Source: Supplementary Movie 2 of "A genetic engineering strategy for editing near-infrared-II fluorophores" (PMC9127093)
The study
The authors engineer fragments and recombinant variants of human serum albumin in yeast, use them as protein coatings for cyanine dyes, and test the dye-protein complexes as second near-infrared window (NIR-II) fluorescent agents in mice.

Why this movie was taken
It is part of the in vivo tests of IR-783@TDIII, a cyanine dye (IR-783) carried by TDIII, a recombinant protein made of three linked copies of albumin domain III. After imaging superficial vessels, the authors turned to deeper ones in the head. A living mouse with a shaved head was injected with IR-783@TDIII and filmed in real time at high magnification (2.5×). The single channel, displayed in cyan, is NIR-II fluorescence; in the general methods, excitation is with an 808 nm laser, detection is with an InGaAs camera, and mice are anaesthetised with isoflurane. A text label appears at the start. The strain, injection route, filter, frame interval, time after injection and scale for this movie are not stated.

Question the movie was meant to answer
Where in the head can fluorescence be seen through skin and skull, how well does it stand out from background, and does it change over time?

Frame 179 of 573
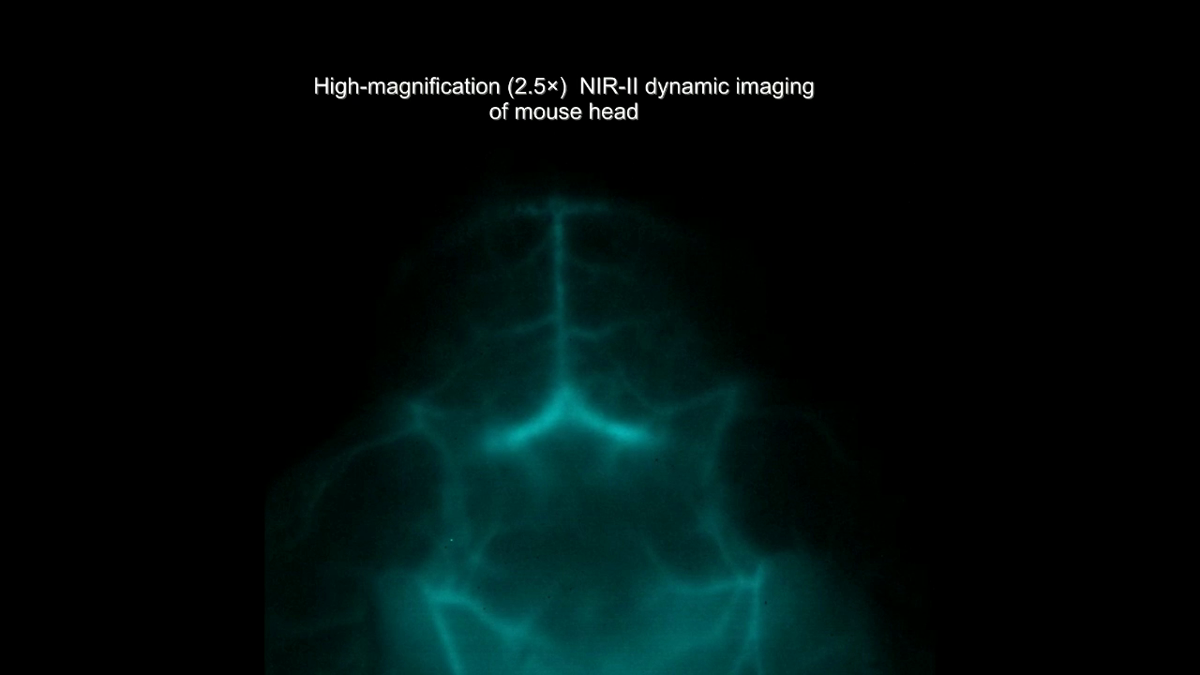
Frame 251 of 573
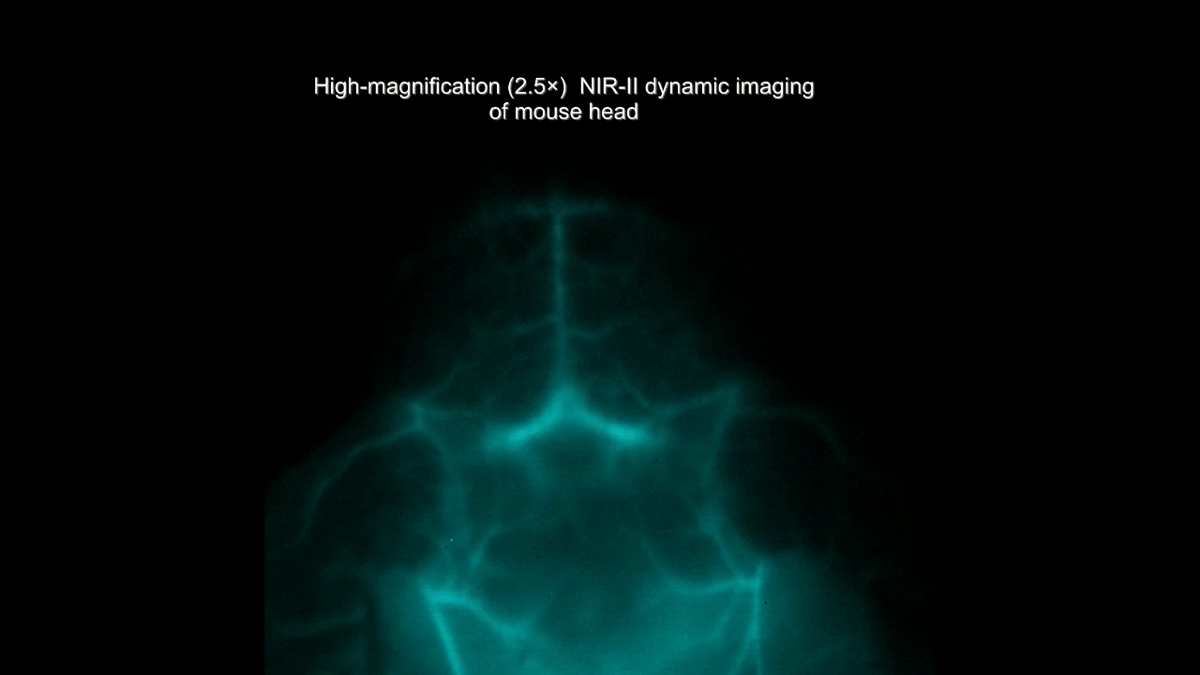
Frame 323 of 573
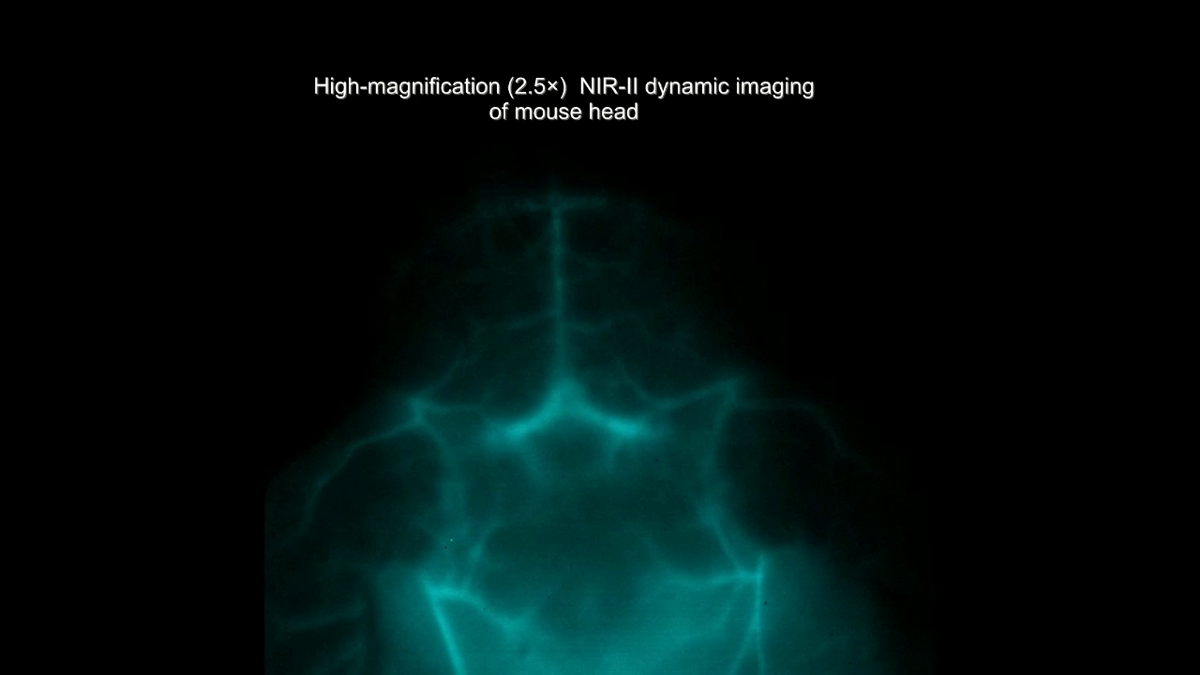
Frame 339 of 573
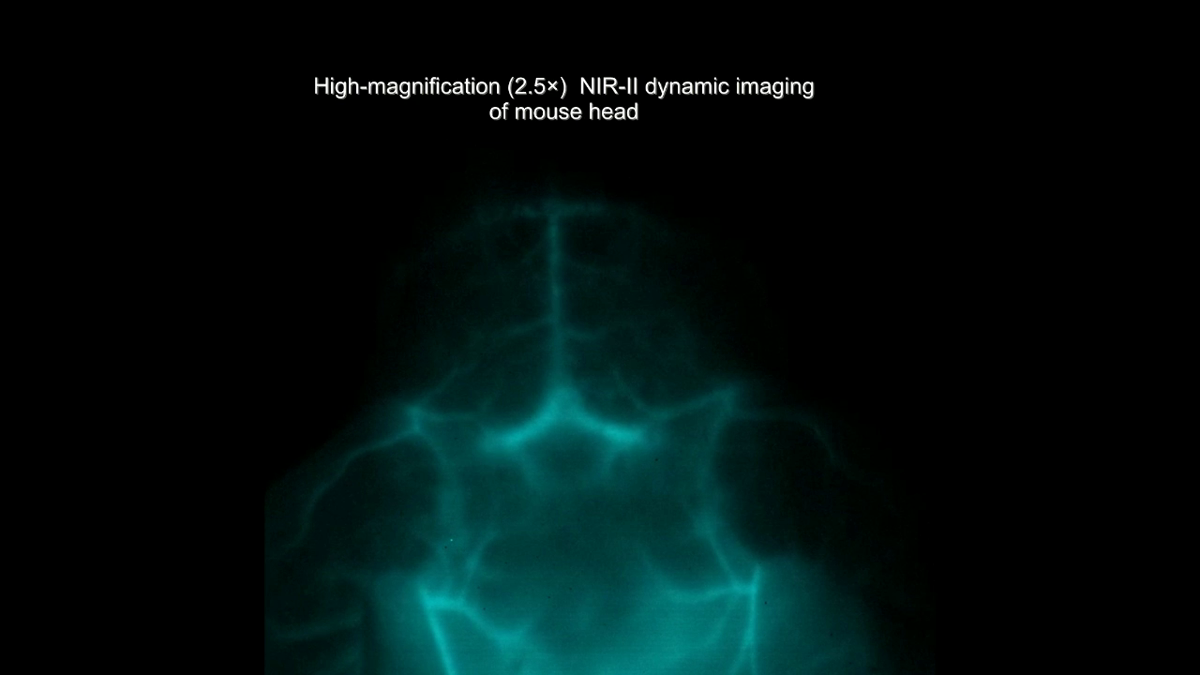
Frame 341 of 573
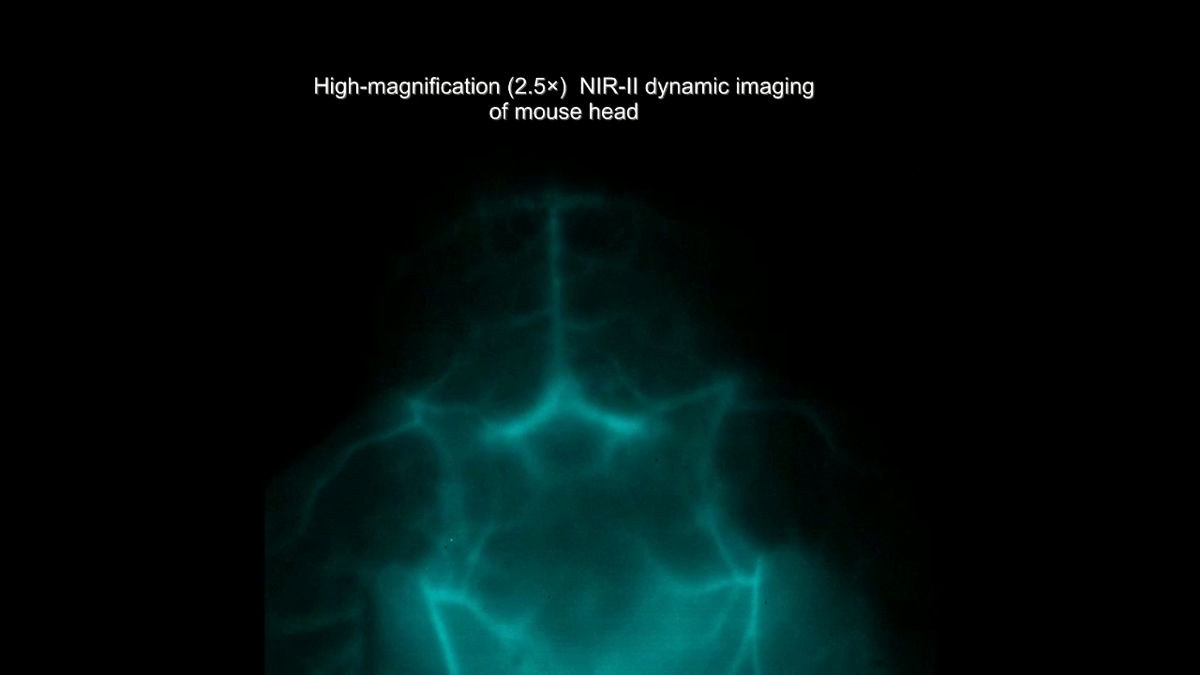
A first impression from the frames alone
Brain drainage turns over while blood outside the skull keeps filling. Seen: the sinuses and brain tissue stop rising near frame 210 and lose roughly a tenth by about 250, while ear and neck vessels keep gaining and then level off. At frame 1 the sinuses dominate and the neck is almost dark; by about 295 the neck veins rival the sinuses. Established: in mice given indocyanine green, the cerebrum also peaks before skeletal muscle (PMC3485229). Inference: a dye crest passes through highly perfused brain and then equilibrates with slower beds, with possible leakage from skin and muscle capillaries. Opposite trends in one field argue against a simple laser or gain change. Capillary leakage outside the brain and slow perfusion would look alike here.

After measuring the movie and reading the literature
Dye peaks in brain before scalp and neck
In one mouse filmed while an injected dye arrived, fluorescence over the forebrain and its draining sinuses peaked and then fell by about 7-20%, while ear, scalp and neck vessels were still gaining, most likely because the same dye in the blood crosses the brain faster than skin and muscle.

What cannot be tested comes first. There is one mouse, no arterial input, no raw counts and no second tracer, and neither other movie shows a head after fresh injection. The pattern below is seen; its cause is inferred.

While dye arrives in the head, two populations of regions part company. All 9 forebrain and sinus boxes peak at frames 196-217 and then fall by 7-20% to frame 300; all 13 boxes elsewhere rise, mostly 5-11%. Counting every measurable block instead of chosen boxes gives the same picture: 116 of 127 blocks over the forebrain fall, and 227 of 235 neck blocks rise with none falling. The head is still to 0.7 px until about frame 310. The observation is confirmed, narrowed to forebrain plus sinuses.

Artefacts are unlikely but not all excluded. A hot pixel's excess over background is flat in the window, and the change does not follow brightness (r=0.02). A smooth surface does explain 64% of the variation between blocks, since brain lies in front of neck. Against drifting light, the forebrain departs from that surface, and scalp veins gain contrast while a cortical vein loses it. Movie 1 warns that opposite trends can occur at 3 h too.

The simplest cause is one dye input crossing fast forebrain and slower skin and muscle. Half-rise runs from forebrain and sinuses to neck tissue, neck veins and ear veins, and a slowdown in arrival is sharp in the sinuses but shallow in neck veins. A delayed sinus curve fits 5 of 5 neck and junction veins over the whole window. However, trained on the first 200 frames it predicts the direction in 13 of 13 boxes but the size within 3% in only 3 of 13. It overshoots ear veins and undershoots some neck tissue. Accumulation alone does worse in 11 of 13, yet better in two tissue boxes. Slow perfusion with several delays, plus some leakage, therefore remains open. 'Drainage turns over' should be read as falling dye in cerebral venous blood; a change of flow was not tested.

The paper uses this movie for vessel contrast. Fig. 6e shows the neck catching up, not the peak and fall; Fig. 7 and Supplementary Figs 31-33 contain no head kinetics. The order of filling is known: indocyanine green peaks in mouse cerebrum before extracranial muscle (PMC3485229), and Cy5.5 enters brain before skull vessels (PMC13249855). What is left is a new case with another dye carrier. It is ordinary perfusion, useful mainly as a reminder that vessel contrast in early frames depends on when the picture is taken.

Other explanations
Leakage or binding outside the brain: possible minor contributor, about 20%. In held-out prediction an accumulating model is worse than delay in 11 of 13 boxes, but better in 2 (midline behind sinuses 4.6 vs 5.5%, mid-neck 2.8 vs 6.4%). With display correction in the compressive direction, which the hot pixel suggests, it wins in 1 of 13; in the opposite direction it wins in 5 of 13. Over all frames, neck tissue fits better with an accumulating term added (0.6-1.0% vs 1.4-2.1%); two perfused compartments beat simple accumulation in 4 of 5 tissue boxes. Undecided.
Display gain or auto-scaling: <2% as cause of the divergence. A shared gain cannot move regions oppositely; a fixed hot pixel's excess over background stays at 36-39 levels, SD 1.2, in 200-310. Earlier it falls 43 to 35, so the display may be compressive and percentages are approximate.
Illumination drift: about 5%. Against my earlier wording, a smooth quadratic surface explains 64% of the variance of the ratio across 488 blocks (a plane 57%), because brain is in front and neck behind. The forebrain still sits 0.034 below that surface and the rest of the mid-head 0.025 above it. Scalp-vein ridges at (690,405) and (460,408) gain while the bridging vein at (600,330) loses local contrast (10.7 to 7.3), and the delayed half-rises need an explanation anyway.
Brightness-dependent bleaching or compression: <3%; ratio and brightness are uncorrelated over blocks (r=0.02). Caution: in Movie 1 at 3 h the heart box falls 79 to 64 while dim regions rise slightly, so opposite trends alone prove nothing.
Motion or focus: <3% before frame 311.
Change in cerebral blood flow or venous routing: about 5%, untested.

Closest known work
Nearest: PMC3485229, opened in passages. Indocyanine green bolus over the mouse head: cerebrum peaks before large vein and extracranial skeletal muscle, muscle's first peak is lower than its later ones, and timing maps outline the brain even through shaved scalp. Same: order of regions, brain-shaped map, perfusion reading. Differs: free indocyanine green, much faster rise (2.7 s). Left as new: only the case, an albumin-domain NIR-II dye, with ear, scalp and neck veins in the same field.
PMC13249855, opened in passages: Cy5.5 enters cerebral before calvarial vessels, time-to-peak separates them (3 mice). Same order; microscopic field.
PMC6273024, opened in passages: NIR-II quantum-dot cerebral vessels through scalp; no regional time courses in the passages read.
PMC7540337 and PMC5139986: seen in search only, scalp contamination of brain optics.

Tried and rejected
One scaled curve for all regions: rejected (12-14% RMS for neck and junction veins). Gain change: not supported. Smooth illumination gradient: fits 64% of block variance, so weakened rather than eliminated. Single exponential delay as a full account: failed as a precise predictor, within 3% RMS in 3 of 13 boxes. Accumulation as a full account: worse in 11 of 13. Frames after 311 excluded for motion. First script failed on a library argument, rerun as a check.

